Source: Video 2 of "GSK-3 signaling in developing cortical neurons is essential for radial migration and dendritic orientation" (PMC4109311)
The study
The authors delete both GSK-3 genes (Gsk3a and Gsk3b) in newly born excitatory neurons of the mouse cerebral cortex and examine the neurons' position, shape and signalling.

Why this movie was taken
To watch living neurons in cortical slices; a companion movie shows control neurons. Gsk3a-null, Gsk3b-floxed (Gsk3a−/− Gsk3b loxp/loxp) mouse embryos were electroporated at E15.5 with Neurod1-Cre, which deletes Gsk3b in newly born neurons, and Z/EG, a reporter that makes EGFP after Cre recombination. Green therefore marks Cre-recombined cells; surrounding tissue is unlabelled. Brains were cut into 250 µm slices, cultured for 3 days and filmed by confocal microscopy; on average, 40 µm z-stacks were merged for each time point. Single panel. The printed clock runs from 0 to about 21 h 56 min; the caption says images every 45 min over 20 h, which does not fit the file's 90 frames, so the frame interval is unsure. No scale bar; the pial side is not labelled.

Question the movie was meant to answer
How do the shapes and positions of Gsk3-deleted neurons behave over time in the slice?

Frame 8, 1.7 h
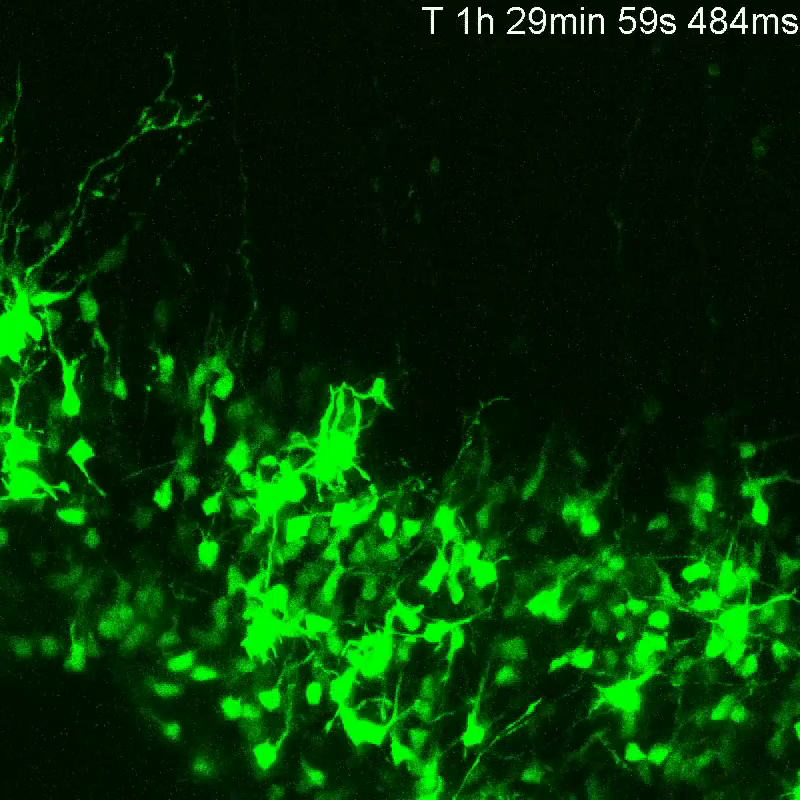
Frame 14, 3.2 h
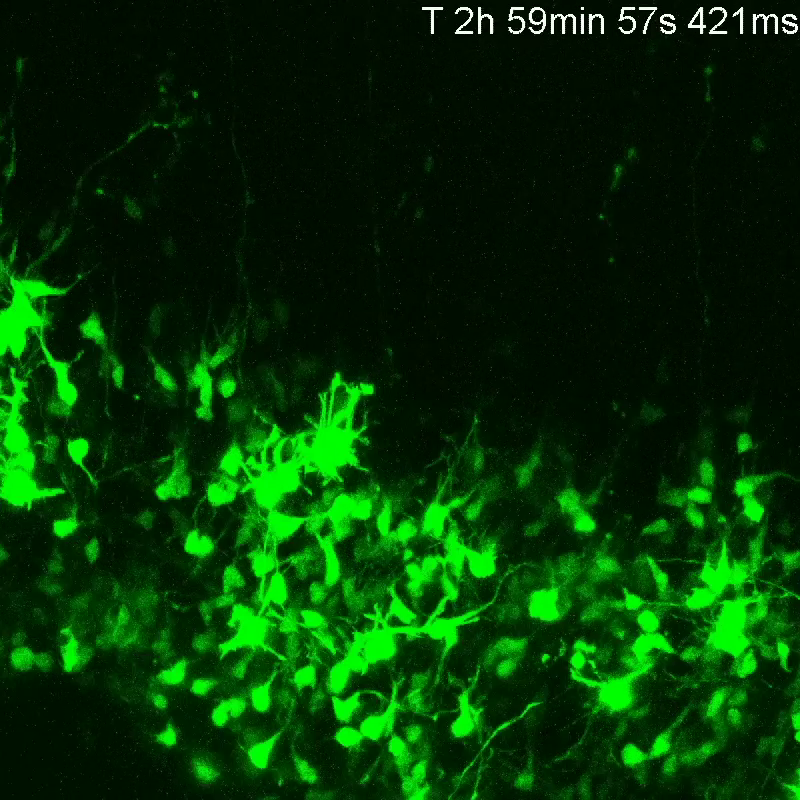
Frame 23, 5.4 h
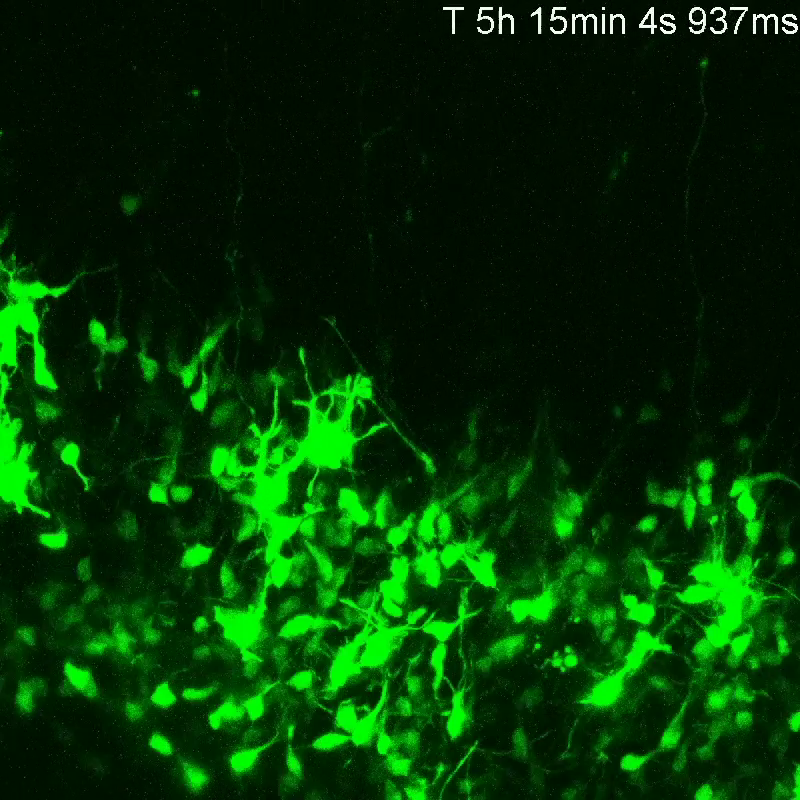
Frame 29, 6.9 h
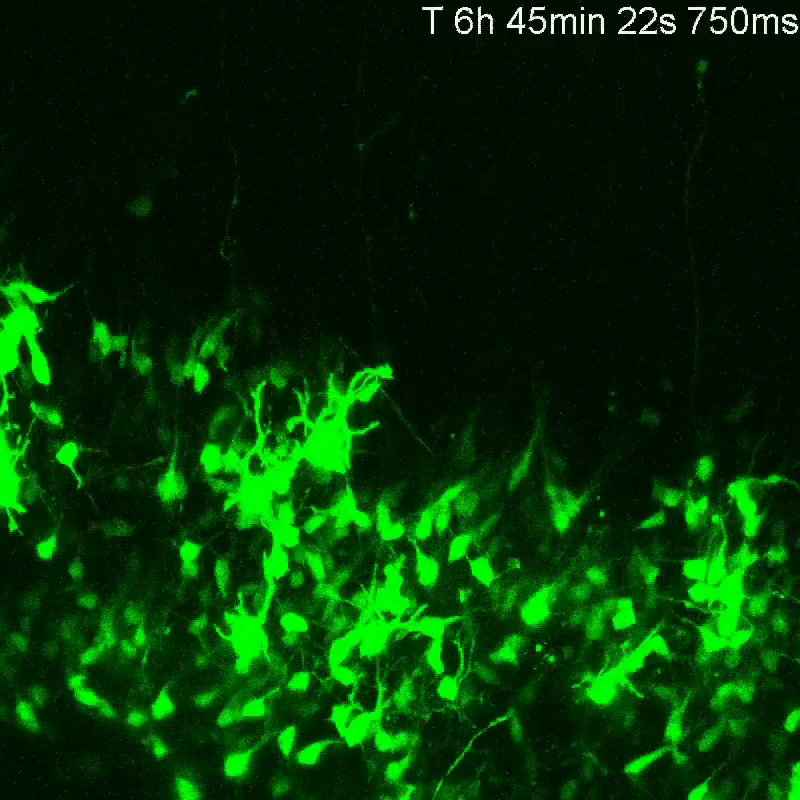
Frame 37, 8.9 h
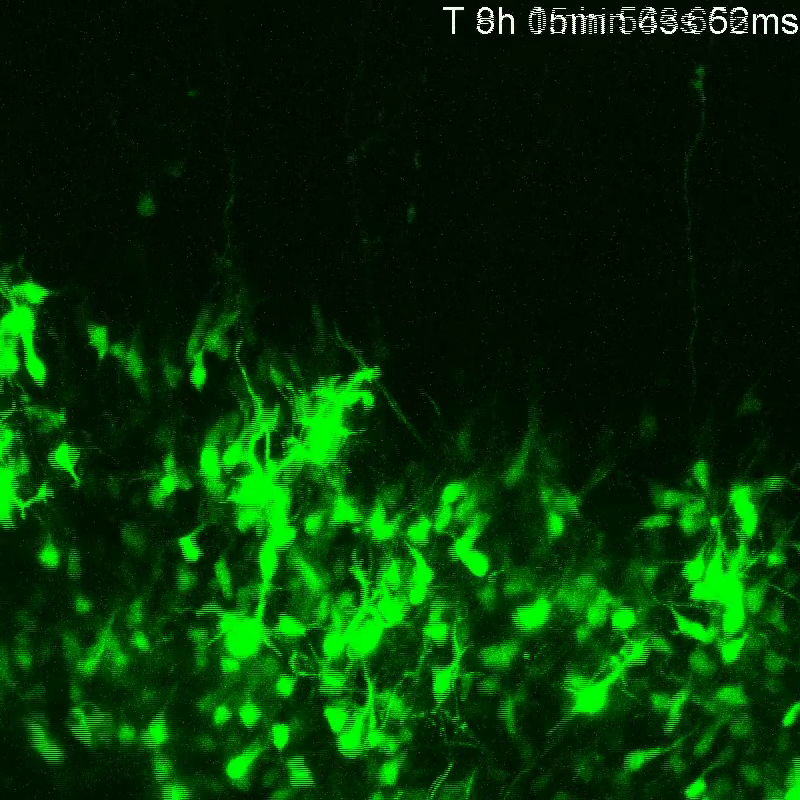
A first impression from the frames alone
A bright labelled cell reaches a fragmenting neighbour and may help clear it. Seen: a compact cell is replaced by a rounded body with beads by about 3 h. The bright neighbour then has a thick curved process directed at it, later withdraws that process and becomes star-shaped. The fragments dwindle over about 5 h, and the bright cell afterwards elongates. Known: reaching toward, contacting and clearing dying cells is typical of microglia, and astrocytes can also do it. Inference: either an EGFP-positive non-neuronal or dye-acquiring cell is mistaken for a mutant neuron, or a mutant neuron contacts or takes up debris. Chance contact is possible.

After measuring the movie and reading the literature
Bright cell briefly touches a dying neighbour
In a mouse brain slice, one labelled cell breaks into round fragments within 45 minutes while a bright, constantly reshaping neighbour has one process against it; the process is gone by the next image, and the debris fades over about five hours without visibly entering the bright cell.

A labelled cell beside a bright, branched neighbour breaks up in this slice: one event, in one movie. The file holds 30 true time points 45 minutes apart, and the break-up falls between two of them. At 2.25 h the cell is compact with a tail; at 3.0 h it is a rounded body with beads. Death is the natural reading, without a marker. In that same image the neighbour has a process curving up to the body. Brightness is continuous from the soma and dips just before the body, so they abut in a projection through about 40 micrometres. Depth is unknown.

Clearance would need debris to enter the bright cell. That could not be tested inside the soma, which is saturated. What could be measured does not show it: 45 minutes later the long process is gone, the gap opens to 15-30 pixels, and the rounded body stays 47-52 pixels from the soma. Cultured astrocytes and zebrafish microglia bring corpses inward. Debris signal is undetectable by 9 h.

The direction of reaching is the strongest point for a response. With debris present, 8 of 22 side processes face it at a dim threshold, more than a uniform direction predicts (p=0.019); at a brighter threshold it is 4 of 13 (p=0.15). Before the break-up it was 1 of 11 or 0 of 9. Yet the same side is also used after the debris has gone, 9 of 44 or 9 of 23, and the periods do not differ. The debris also falls fastest between 5.25 and 6.0 h, when faint processes again face it. I therefore keep a modest probability for a response.

The ordinary reading remains better. This cell had side processes in 10 of 11 early time points, with changing angles, and one faced the intact neighbour at 0.75 h. Two other bright cells remake branches without an obvious corpse. Multipolar cells are known to do so, and the authors mark a similar cell as multipolar. Its identity is untested: it keeps an oblique process, but it moved about 43 pixels relative to tissue.

The control movie has one candidate bead cluster that faded in about 3 h without a branched labelled cell reaching it. Fragmentation may therefore not be specific to Gsk3 deletion, and debris can fade without such contact. The paper does not mention the event. I conclude: real fragmentation, brief projected contact, clearance not supported.

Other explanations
1. Mutant neuron that senses or nibbles debris (about 0.17). For: direction bias at the dim threshold with debris present, processes at T7-T8. Against: bias not significant at the bright threshold or against the later period, no inward transport. Small uptake is not excluded.
2. Glial or microglial cell, labelled by leaky recombination or acquired GFP (about 0.12). For: larger and brighter than most, short-lived branches, about 43 px own movement; electroporation activates microglia. Against: a thick oblique process is followed through all 30 time points, although at T0-T5 it merges with another labelled cell in projection; neuron-like shape late. No stain.
3. Cell and debris at different depths, or the curved piece belongs to the dying cell (about 0.1). For: merged z-stack, intensity dip at the tip. Against: process continuous with the bright soma.
4. Contact kills the neighbour (about 0.01). Contact is first seen with fragmentation, so order is unresolved.

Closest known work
Nearest, PMC3312890 (opened, passages): in culture, astrocyte processes adhere to corpses, gather them to the cell body and engulf them; 21 of 26 neurons touching free-floating corpses died. Same: a process meeting a corpse. Differs: slice tissue, corpse not gathered, touching cell alive about 19 h later.
PMC9674339 (opened, passages): zebrafish microglia form phagosomes at branch tips and transport them to the soma; about 40% of attempts abort. Same geometry; here no transport, unmarked cell type, 45 min sampling.
PMC4231986 (opened, passages): review; multipolar cells extend and retract processes in different directions; cites the source paper. Same process behaviour, no corpse.
PMC5998590 (opened, passages): electroporation makes microglia amoeboid and raises hypothalamic cell death. Bears on identity and on who clears.
PMC6325556 (opened, passages): microglia respond to injected plasmid DNA; filmed in slices.
PMC4553390 (abstract only): zebrafish microglial engulfment.
Searches for phagocytic immature neurons returned no matching mouse cortical report; titles and abstracts only. Left as new: one projected contact between a labelled cell in a Gsk3-deleted slice and a fragmenting labelled neighbour, with no shown function.

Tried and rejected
Fixed-window component counting of debris merged with passing cells; replaced by a top-hat window following the soma. The bead-cluster detector found the known event at T6-T8 but missed it at T4-T5, and most other hits had 4 beads. In the control it gave hits at every time point, and I inspected only one of these regions closely plus one further region, so it cannot give death rates. My first report said the control had no counterpart at all and that the bright cell barely moved; checks corrected both. Protrusions at 119-148 degrees late in the movie include passing dim cells, so the later-period direction counts are a rough comparison only.

